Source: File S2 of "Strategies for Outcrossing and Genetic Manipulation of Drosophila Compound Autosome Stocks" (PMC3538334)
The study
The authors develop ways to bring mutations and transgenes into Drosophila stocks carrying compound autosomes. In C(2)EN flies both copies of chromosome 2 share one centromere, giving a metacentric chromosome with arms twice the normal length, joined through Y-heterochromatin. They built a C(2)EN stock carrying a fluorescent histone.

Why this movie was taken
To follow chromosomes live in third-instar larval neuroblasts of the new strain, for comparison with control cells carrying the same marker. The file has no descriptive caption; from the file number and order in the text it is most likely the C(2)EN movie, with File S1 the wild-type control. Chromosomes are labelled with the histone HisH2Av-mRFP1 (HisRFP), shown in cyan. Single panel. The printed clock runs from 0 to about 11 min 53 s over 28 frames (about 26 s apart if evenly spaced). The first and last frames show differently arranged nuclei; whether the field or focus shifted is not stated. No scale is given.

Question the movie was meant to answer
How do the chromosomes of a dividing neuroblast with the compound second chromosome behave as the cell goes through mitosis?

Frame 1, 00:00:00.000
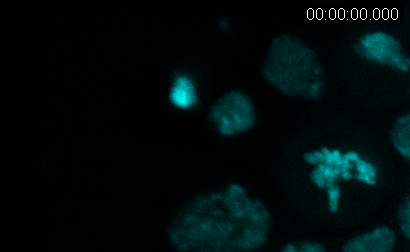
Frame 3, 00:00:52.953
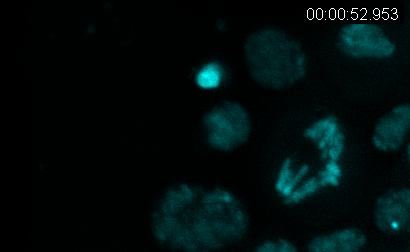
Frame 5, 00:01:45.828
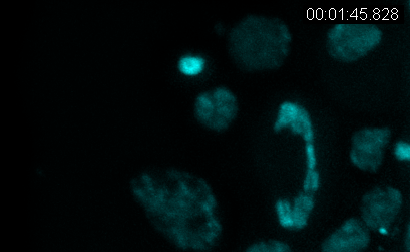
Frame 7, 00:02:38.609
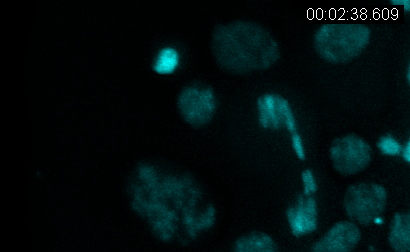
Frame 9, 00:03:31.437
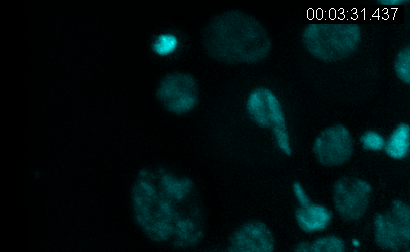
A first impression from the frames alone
Matching dim narrowings divide the long trailing arms of both sister sets into a proximal and a distal segment. Frames 4-8 show the strand broken into segments by dim constrictions. After the tips part (frame 6), each sister set carries a distal segment of similar length behind a narrowing, so the pattern is mirrored between sisters. A mirrored position suggests a fixed feature of the chromosome rather than random stretching. The background says the arms are twice normal length. If each arm holds the equivalent of two ordinary arms in tandem, an old pericentromeric or junction block would lie partway along it and could condense or stretch differently (inference; the arm order is not given). In the second neuroblast, frames 26-28 also show an outer bar set off by a dim narrowing, which may be the same feature. Against this, the upper narrowing fades by frame 9, and stretched chromatin or arm tips of another chromosome ending there would look similar.

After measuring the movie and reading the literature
Waists on double-length chromosome arms during division
In one fly stem cell pulling apart double-length chromosomes, both trailing strands have a dim waist at a similar place, probably at or beside the known heterochromatin joint, although no marker in the movie tests that.

What the movie cannot show comes first: there is no marker for the linker, and only one C(2)EN anaphase was filmed. The identity of the narrowings is therefore inferred.

C(2)EN carries both copies of chromosome 2 on one centromere, each arm being two ordinary arms joined by Y-heterochromatin. The first reader saw dim narrowings at matching places in the trailing strands of both sister sets.

The narrowings are there, in 2 of 2 sisters of this anaphase, in every frame from 5 to 8. Brightness falls 25-51% below the weaker flank. In a harsh comparison, 400 random paths through control sister masses reached 35%, and paths through this cell's own bundled chromosomes reached 33%. Seven of eight dips exceed both; the upper one in frame 8 does not. The waist lies 23.5-28 pixels from the tip. As a fraction of the path the sisters agree within 0.02 in frames 5-7 and differ by 0.07 in frame 8; the value itself ranges from 0.30 to 0.50 with the assumed pole position. Similar dips occur on an arm in the frame 1 plate and on the outer bar of a second neuroblast in frames 24-28, but neither arm can be identified.

The matching position favours a fixed feature, and the source paper names one: the linkers appear as constrictions in the middle of the compound arms (Fig 1). Fig 4B shows this same cell, with the strand arrowed only as lagging arms. Oliveira et al. 2014 matched the metaphase constrictions to the ectopic heterochromatin by FISH and found that the block lags in anaphase, with stretching between it and the centromere. The waist, about 55-66% of the way from pole to tip, fits.

Several measurements do not help this reading. The paper's fixed linkers are bright by DAPI, while the waist is dim with the histone marker. The distal piece is clearly brighter than the proximal flank in the upper sister only. The upper fraction drifts. Lengths on both sides of the waist stay roughly constant, so one-sided stretching is not seen here. Gaps beside ordinary arms or a change of focal depth remain possible.

The observation is confirmed for one cell. That the waist is the linker or its immediate flank is likely, not shown, and its cause is untested. The underlying constriction is already published; what remains new is a live measurement of paired waists in one anaphase. Imaging HisRFP with a heterochromatin or Rad21 marker in many cells would decide.

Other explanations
1. Ordinary arms ending or neighbouring arms leaving a gap beside the strand (about 12%). For: gaps in a control mass reach 0.35. Against: 7 of 8 dips are deeper, and peak brightness falls below both flanks.
2. Random stretch or change of focal depth (about 10%). For: 2D image, position drift in the upper strand, weaker at f9. Against: f5-f7 positions match within 0.02 in both sisters.
3. Break or detached piece (about 1%). Against: signal stays above background through the waist and the pieces are drawn in by f9-f13.
4. Noise, compression, duplicate frames (about 1%). Against: present in 8 of 8 sister-frames, all frames differing.
5. Another long chromosome (about 1%). Against: the paper's karyotype shows no other compound chromosome.

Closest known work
Nearest: PMC4188515 (Oliveira et al. 2014), opened in part. Same: C(2)EN larval neuroblasts, constrictions matched to ectopic heterochromatin by FISH, live lagging and stretching, block position measured (fixed FISH). Differs: in the text read I found no live, sister-matched narrowing measurement; its figures and movies could not be viewed.
PMC3538334 (source), opened: constrictions at the linkers in fixed metaphase.
PMC5569077, opened by keyword: trailing chromatids in neuroblasts, C(2)EN stock used; myosin and elongation, no arm narrowing in passages read.
Left as new: only the live measurement of paired waists in one cell.

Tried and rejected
My first draft inferred that lengthening lies on the centromere side; withdrawn, because proximal lengths are also constant over f5-f8. The 0-15% comparison from hand-picked paths was replaced by random paths reaching 0.35. Sister agreement of 0.03 through f8 depended on the chosen pole; jitter gives 0.07 at f8. Extra minima inside the bundles, f4 lower and the first f9 lower value were not used. The double peak across the lower distal piece at f6 is not clear at f7-f8, so it does not show two arms. Absolute size against the control is not comparable without a scale.

